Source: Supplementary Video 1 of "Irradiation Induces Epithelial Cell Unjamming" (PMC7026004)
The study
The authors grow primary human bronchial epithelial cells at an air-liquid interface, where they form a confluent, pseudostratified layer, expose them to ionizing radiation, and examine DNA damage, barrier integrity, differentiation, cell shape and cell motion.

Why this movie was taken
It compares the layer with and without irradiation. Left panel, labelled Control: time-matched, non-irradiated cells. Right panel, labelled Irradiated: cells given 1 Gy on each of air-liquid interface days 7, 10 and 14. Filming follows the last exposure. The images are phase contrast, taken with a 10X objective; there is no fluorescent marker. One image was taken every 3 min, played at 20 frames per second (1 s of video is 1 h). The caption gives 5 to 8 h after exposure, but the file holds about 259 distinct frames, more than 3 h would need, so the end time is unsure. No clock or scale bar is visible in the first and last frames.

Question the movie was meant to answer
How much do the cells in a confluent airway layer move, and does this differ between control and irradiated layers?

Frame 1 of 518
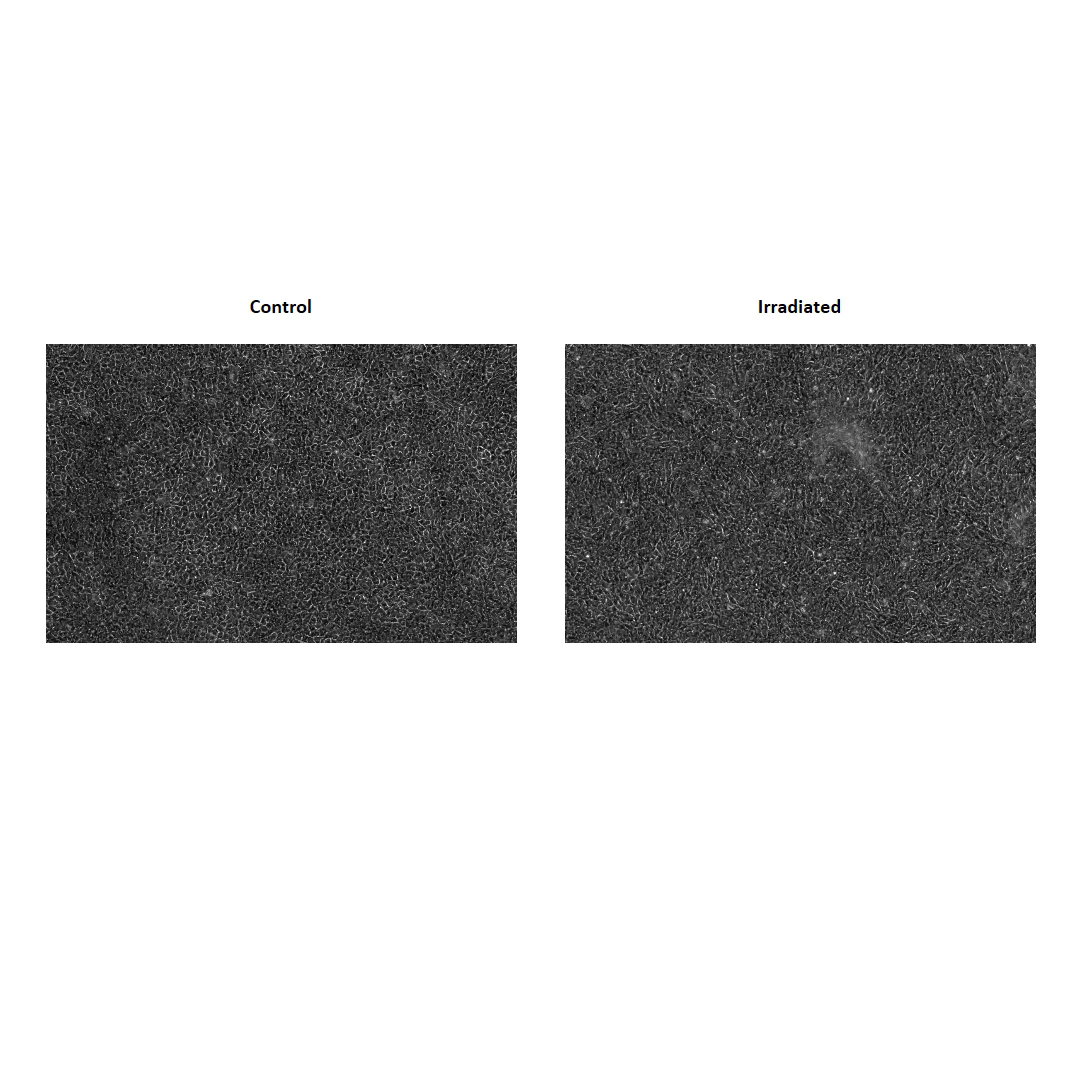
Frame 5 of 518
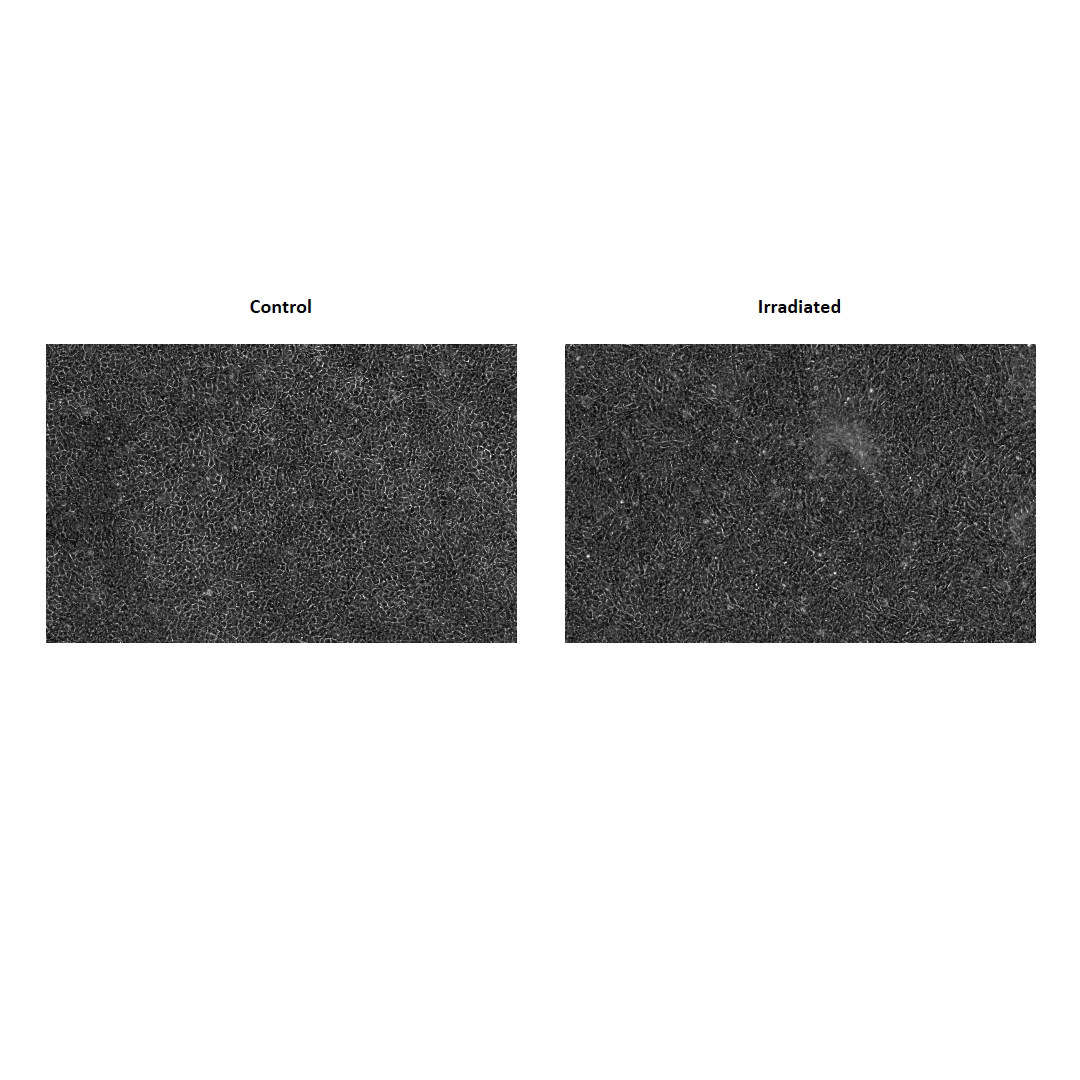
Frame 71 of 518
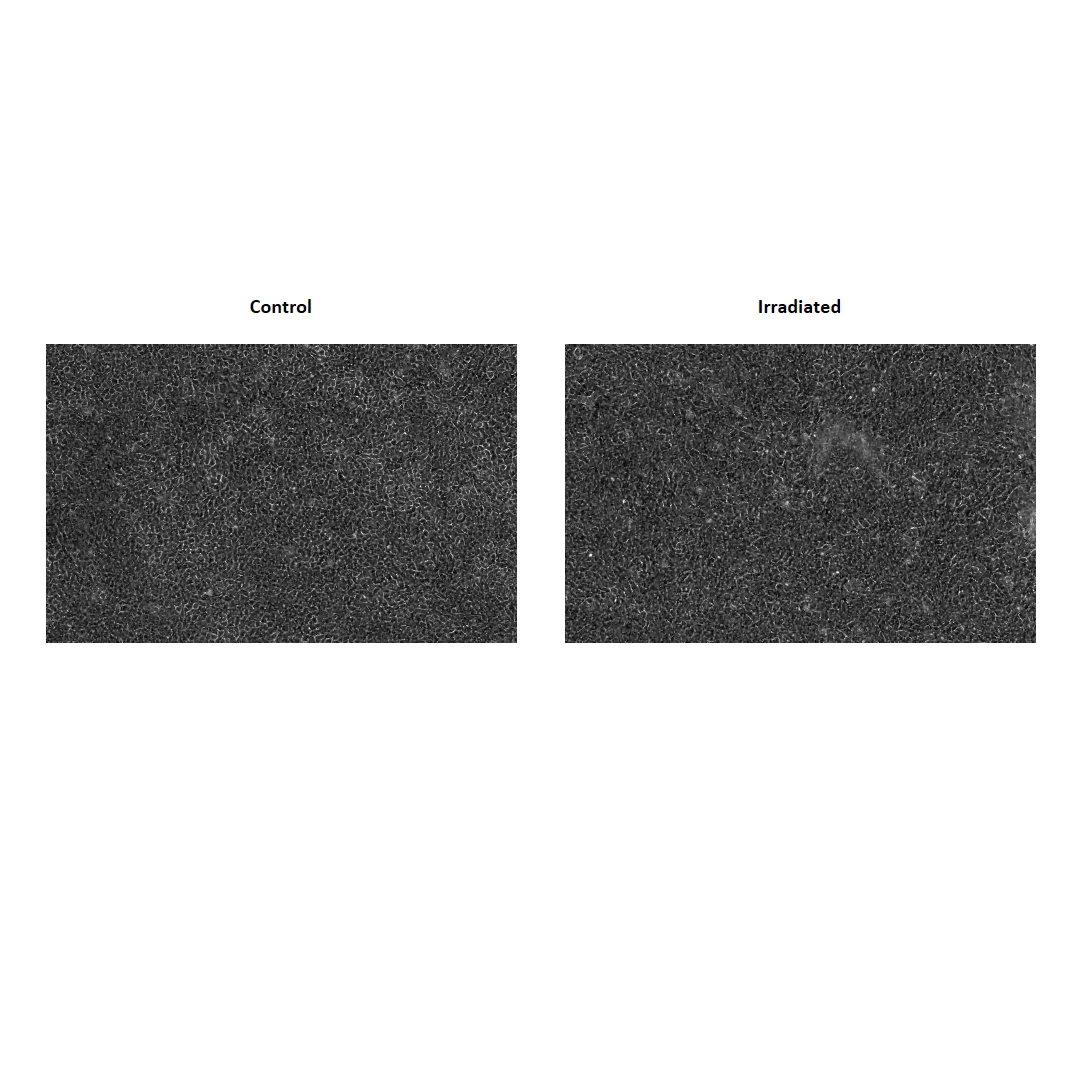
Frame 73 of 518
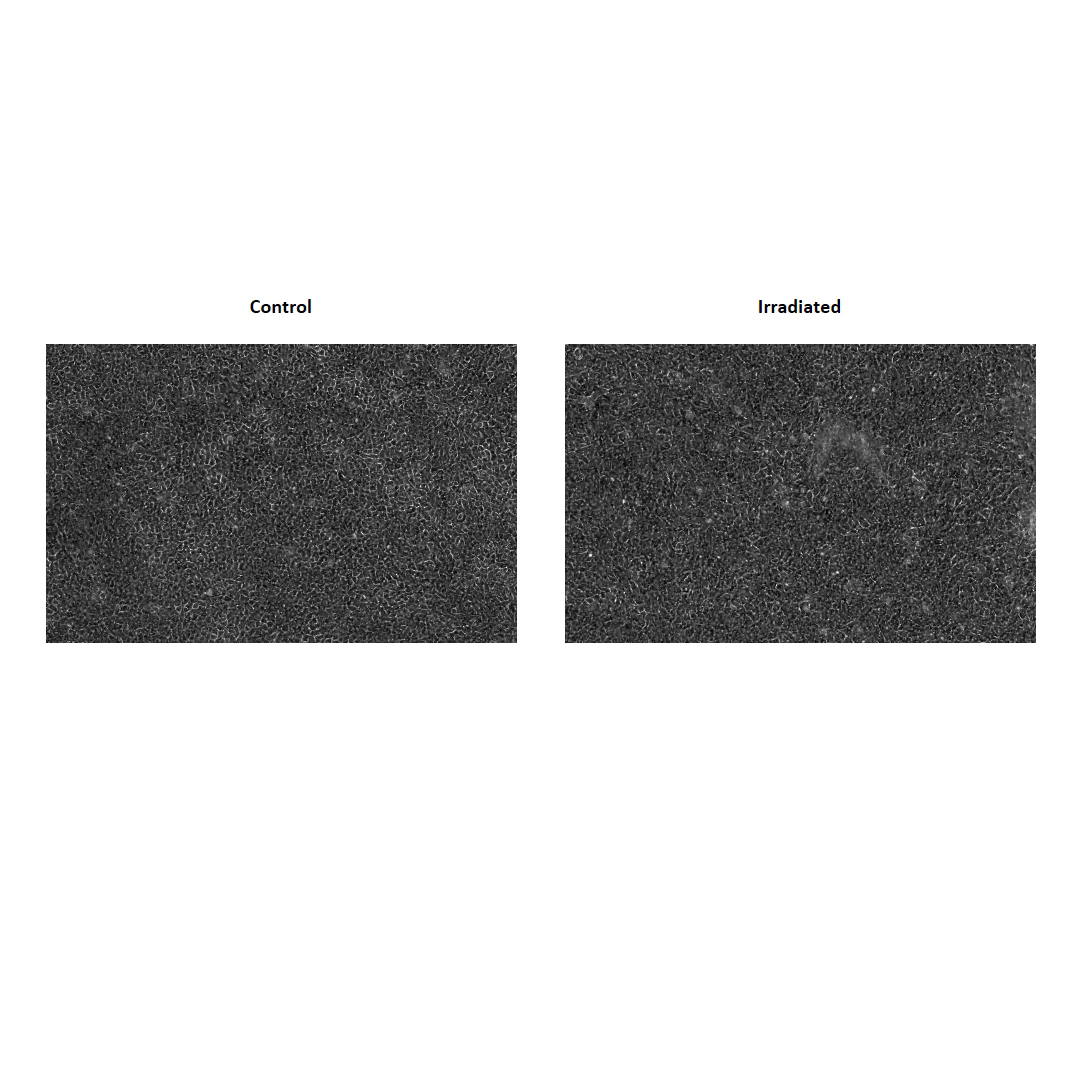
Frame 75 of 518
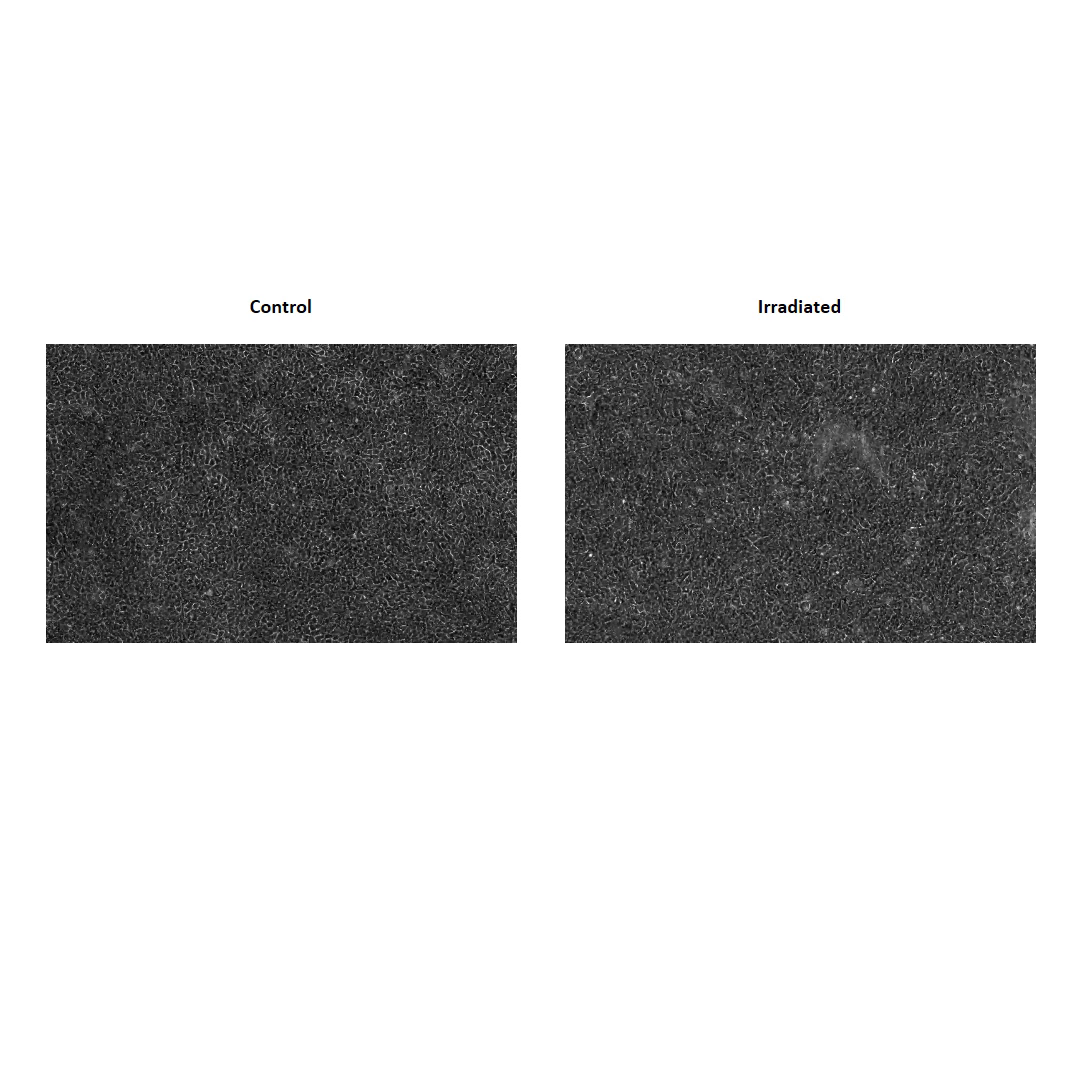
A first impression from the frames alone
Streams turn back on themselves over a few hours. Seen: a group far from the arch moves toward one side, then returns. The summary reports that local direction is unrelated after 2 h and tends to be opposite after 3 to 4 h. A freely flowing sheet would lose memory without preferring reversal. Inference: part of the movement may be elastic recoil or a slow contractile oscillation, so the layer may be deforming near its jamming point rather than truly flowing. Net neighbour exchange could then be small despite visible motion.

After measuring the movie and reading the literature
Irradiated airway cell streams partly turn back
In one filmed field of an airway cell layer set moving by radiation, groups of cells that drift one way tend to drift partly back 2.5 to 5 hours later, though very few return all the way and the cause was not tested.

A mature airway layer normally sits still. Three 1 Gy exposures set it moving, and the authors call this unjamming, a change from solid-like to fluid-like. Speed alone cannot tell flow from a solid pushed to and fro. The movie holds about 17 h of frames (346 distinct), enough to look for return, but it is one irradiated field, and the tests that would name a cause (myosin block, junction cuts, force) cannot be run on it.

The first reader's observation holds. Groups of cells stream together for about 1.5 h, then tend to move the opposite way. Both named groups do so: the top left moves right, left for three hours, then right; the band below the arch follows a similar course. Against fixed specks on the substrate, velocity autocorrelation at 2.5-4 h is -0.126, against +0.020 +/- 0.034 in 200 no-recoil surrogates. It is negative in 4 of 4 quadrants at 3 h. The second half alone is weaker (P=0.06), and the simplest measure, unweighted direction without drift removal, is near zero (-0.013). Synthetic movies show that the method neither invents nor misses such a lobe. The control layer barely moves, so it is a weak negative.

The inference, elastic recoil with little neighbour exchange, is only partly supported. For it: tracers 14 px apart stop separating after about 3 h (1.10 then 1.14 px), in 3 of 4 quadrants, while 6 of 6 no-recoil simulations kept spreading. Against it: only 46 of 2,201 excursions returned fully, net-to-path ratio is no smaller than in surrogates, the bottom-left quadrant shows little recoil, the whole field never regains its texture, and local texture is largely lost within 2 h even along tracks. Exchange between single cells is below the resolution. The tracer slope (-0.27) used a window chosen after a first one failed.

Partial elastic recoil remains the best reading, at about 45%. A slow active oscillation is open, because the record is too short to show a period, as are cells that simply turn back.

The paper reports speed, 3 h displacement and one map, not reversal. Reversal is already known: dense epithelia show anticorrelated, elastic-like steps (PMC13127560), and elastic modes driven by persistent motility explain swirls in corneal sheets (PMC7075903). What remains new is the case: multi-cell streams in a radiation-activated airway layer that partly turn back over hours.

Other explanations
1. Slow active oscillation or contractile cycle (about 27%). For: same lobe, positive values near 7 h. Against: P=0.075-0.095 and about two cycles in the record. Not excluded.
2. Cells turning back on their own, or changing swirls in a fluid layer (about 18%). For: curl reverses most; texture is lost within about 2 h; full return is rare. Against: neighbouring regions stop separating in 3 of 4 quadrants. Steady swirls would not give a negative lobe at a fixed point. Surrogates assumed exponential memory, so other fluid dynamics are not all excluded.
3. Stage drift, focus or compression (about 6%). Substrate specks move about 1 px in the first hour and again late. Against: lobe survives substrate correction and dropping the first 1.5 h.
4. Static background biasing PIV (about 4%). For: recoil is weaker without subtraction (slope -0.09, MSD exponent 0.68). Against: simulations with the same static pattern show no plateau, and the unsubtracted pair exponent is still 0.15.

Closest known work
Nearest: PMC13127560 (Sci Adv 2026, opened). Same: dense epithelial cells make directionally anticorrelated, elastic-like steps with subdiffusion. Differs: single-cell nuclei in slow dense tissue, anticorrelated already at 10 min steps, memory gone by about 200 min. Left as new: reversal of multi-cell streams that first persist about 1.5 h, in a radiation-activated primary airway layer described as unjammed.
PMC7075903 (Nat Commun 2020, opened): persistent motility coupled to elastic modes explains swirls and velocity autocorrelation in corneal sheets. Same: proposed mechanism. Differs: no reversal in the passages read.
PMC7542457 (Nat Commun 2020, overlapping authors, opened): speed and effective diffusivity of airway layers in unjamming. Differs: no reversal or velocity autocorrelation in the passages read.
PMC7314837 (opened): cites oscillations, including Peyret 2019, which I could not find, so an oscillation precedent was not read.
PMC13571252 (opened): 'undulating' means local directional synchrony. PMC13213797 (opened): airway jamming; passages found did not cover return.

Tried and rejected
Whole-sheet texture return: none; correlation falls monotonically. Full return of patches: 46 of 2,201. Net/path ratio: not reduced. Oscillation period: not significant. First tracer window (1.5-4 h on 0-1.5 h): slope +0.14, not negative, because it overlaps leftover persistence; the 2-5.5 h window was chosen afterwards, so its slope is post hoc. Slope as a test: chance negatives in 4 of 6 small-field simulations. Unweighted direction without drift removal: -0.013 at 3 h. Travelling pattern: no comparable displaced peak; largest positive value away from zero shift 0.11-0.13. Cell-scale neighbour exchange: not resolvable here. Surrogates assume exponential memory.

